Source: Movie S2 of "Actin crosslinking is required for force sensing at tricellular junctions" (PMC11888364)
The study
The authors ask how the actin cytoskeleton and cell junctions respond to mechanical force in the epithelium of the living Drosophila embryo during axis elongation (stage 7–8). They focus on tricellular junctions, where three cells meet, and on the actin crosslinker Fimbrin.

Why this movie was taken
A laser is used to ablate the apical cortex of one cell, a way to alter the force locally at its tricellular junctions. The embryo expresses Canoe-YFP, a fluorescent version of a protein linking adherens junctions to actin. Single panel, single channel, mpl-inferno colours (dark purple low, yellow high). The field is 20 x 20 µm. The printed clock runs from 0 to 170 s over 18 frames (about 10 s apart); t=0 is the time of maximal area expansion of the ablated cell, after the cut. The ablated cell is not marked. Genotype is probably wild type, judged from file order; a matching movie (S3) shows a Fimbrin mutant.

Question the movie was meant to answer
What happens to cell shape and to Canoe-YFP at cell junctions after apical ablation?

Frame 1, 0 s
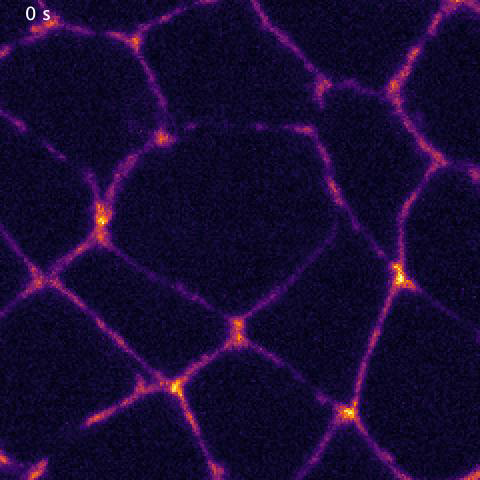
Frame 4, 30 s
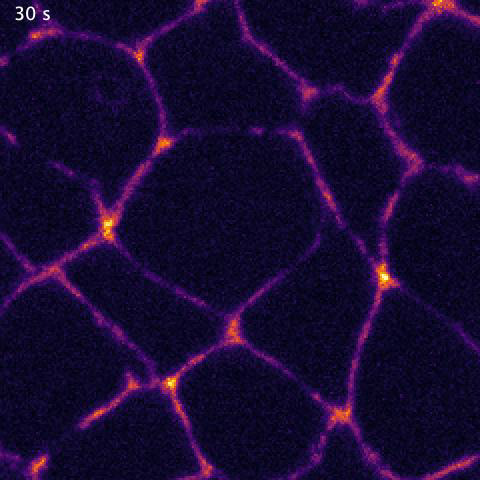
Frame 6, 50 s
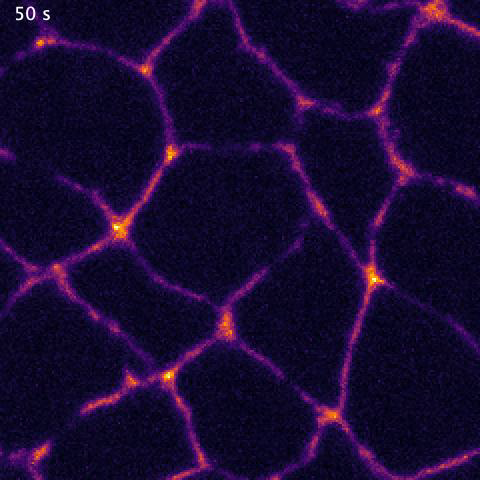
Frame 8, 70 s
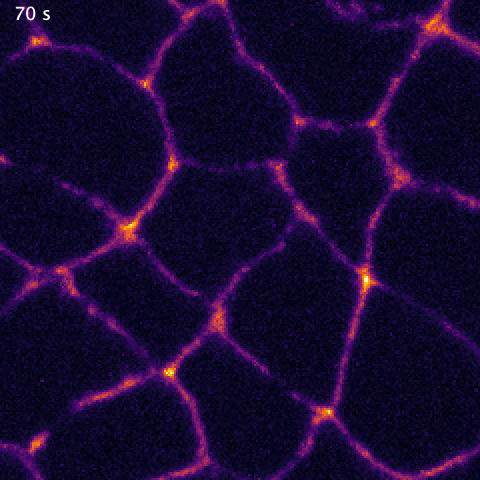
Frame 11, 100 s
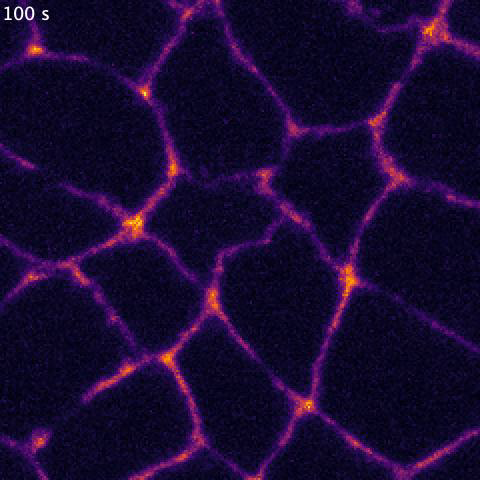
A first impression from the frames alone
A roughly four-sided neighbour gains a new contact at each end of one shrinking contact. Frames: at 0 s the lower-left neighbour looks like a four-sided slab whose two far corners are near four-cell meeting points. Both corners later open into short contacts, while the contact between them goes from straight to wavy and beaded and its end-to-end distance falls from roughly 7 to 4 µm (hand estimate). The notes report the two new contacts, but not that they flank one shrinking contact. Inference: the two openings and the buckling may be one coupled event, with the shared contact giving up length as the neighbour moves toward the constricting cell. Ordinary axis elongation could produce the same pair.

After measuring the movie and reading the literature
Contact's two ends slide inward in turn
In one cell beside a laser-wounded fly embryo cell, a contact shortens as its two ends slide inward one after the other while the contacts flanking it lengthen, a behaviour already described in unwounded embryos and not shown to be caused by the wound.

Not tested first: whether the cut caused anything here. There is one event, one pre-cut still and no matched uncut cell.

After one cell's apical cortex is cut, it shrinks from 57.8 to 12 µm2. The first reader saw its slab-shaped lower-left neighbour gain contacts at both far corners while the contact between them shortened and buckled.

The shortening is real in this one contact: 6.2 to 4.4 µm end to end, 6.0 to 4.5 µm along its path. The contacts at its ends do lengthen. Only the lower belongs to the neighbour; the upper joins the two cells beside it. Both already read about half a micron at 0 s, so neither is clearly new.

The ends move in turn. Up to 90 s the contact loses 0.85 µm as the upper bridge gains 0.81. From 90 to 150 s it loses 0.78 as the lower gains 1.14. The three lengths add to 7.5 µm with 5% variation, until a rise to 8.2 at 160-170 s. Against simple transfer, single-step changes do not mirror each other (0.56 and -0.01). Waviness starts only at 140 s, after most of the shortening.

This is close to published behaviour in uncut germband. PMC6037471 reports that vertices of a shrinking contact slide independently, sometimes taking turns, with total length conserved and the flanking contacts lengthening. What is left as new is one instance next to an ablated cell.

A role for the wound is not supported. Fig. 3J, which I match by eye to this movie mirrored, shows both near-four-way corners 80 s before full relaxation. The lower contact is flat while the ablated cell contracts fastest and grows as that slows and the neighbour regains area. Another near-four-way corner nearby stays closed. None of four other ablation movies shows a clear repeat, though few far corners are visible. In uncut wild type, 11 of 156 candidate contacts passed the automatic test, but on viewing about 2 of 11 convince, enough to show that the pattern can occur without a cut, not its rate.

The source paper shows this cell without comment and plots only intensity and ablated-cell area.

I score it low: known vertex sliding. One lead remains: in 1 of 1 corner followed, the vertex comes to rest at a Canoe bead visible from the first frame. Depth-resolved recordings of many corners would be needed to test it.

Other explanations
1. Wound-driven opening, A's contraction pulling N off its outer neighbours (about 15%). For: same time window; locally increased tension more than doubles new-edge growth in PMC4775222. Against: A contracts fastest at 30-60 s, when N-O2 is flat; N-O2 grows as A's contraction slows (smoothed increments versus dA +0.73) and N's area recovers (+0.86); B-O versus dA is 0.05 (autocorrelated, about 15 points). The near-four-way E-S corner stays closed (E-21 0.11 -> 0.23, 13-E 0.42 -> 0.37 µm). No clear repeat in 4 other ablation movies.

2. One mechanically coupled event at both ends, as the first reader inferred (about 5%). For: the three lengths sum to a near constant. Against: ends move in turn; increment correlation between them is -0.35 raw and -0.36 smoothed.

3. Re-expansion of N pushes the lower corner open and bends N-O after 130 s. For: N area 17.4 -> 21.6 µm2 from 90 s, N-O2 increments track it (0.86), waviness starts at 140 s. Against: N-O2 lengthening itself enlarges N, so direction is unknown; most shortening precedes it. May coexist with the best explanation.

4. Projection of corners at different depths (about 5%). For: 4-10 z-slices are projected; a spur sits beside the lower corner in frames 1-6. Against: N-O2 reaches 2 µm with sharp ends. Not excluded for the first 0.5 µm.

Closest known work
PMC6037471 (opened at passages), nearest: vertex sliding in uncut germband. Same: two ends of a shortening contact move independently and in turn, flanking contacts lengthen, total length conserved (168 triplets). Differs: E-cadherin and membrane markers, no ablation. Left as new: only that one such contact is seen in the neighbour of an ablated cell, with Canoe-YFP.

PMC4775222 (opened at passages): new-contact growth depends on contraction of surrounding cells; applied tension more than doubles it; controls 0.3-0.5 µm/min. N-O2 here about 0.6 µm/min. Differs: single four-cell corners.

PMC3994776 (opened at passages): stage 14 wounds; contacts back from the edge shrink and exchange neighbours. Differs: large wounds, an hour scale.

PMC8887740 (search opening only, not opened): model of junction slippage in intercalation.

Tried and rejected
- First uncut count (42 of 848) discarded: length changes up to 8.8 µm showed tracking failure. The stricter rerun (11 of 156; same test detects N-O in the main movie) was then viewed: hits share contacts and about 2 of 11 convince by eye. It shows that the pattern can occur uncut, not how often.
- N gaining a W contact at the upper corner: rejected, N-W is zero throughout.
- Bright bar in the Fimbrin mutant as a repeat: rejected, its ends stay about 1.3-1.4 µm apart by eye while Canoe fades between them.
- Canoe loss as the cause of shortening: not supported, mean N-O intensity 70 at 0 s, 58-66 later.
- Not testable here: pre-cut rates (one still), matched ablated versus uncut frequency, orientation to the embryo axis, depth.

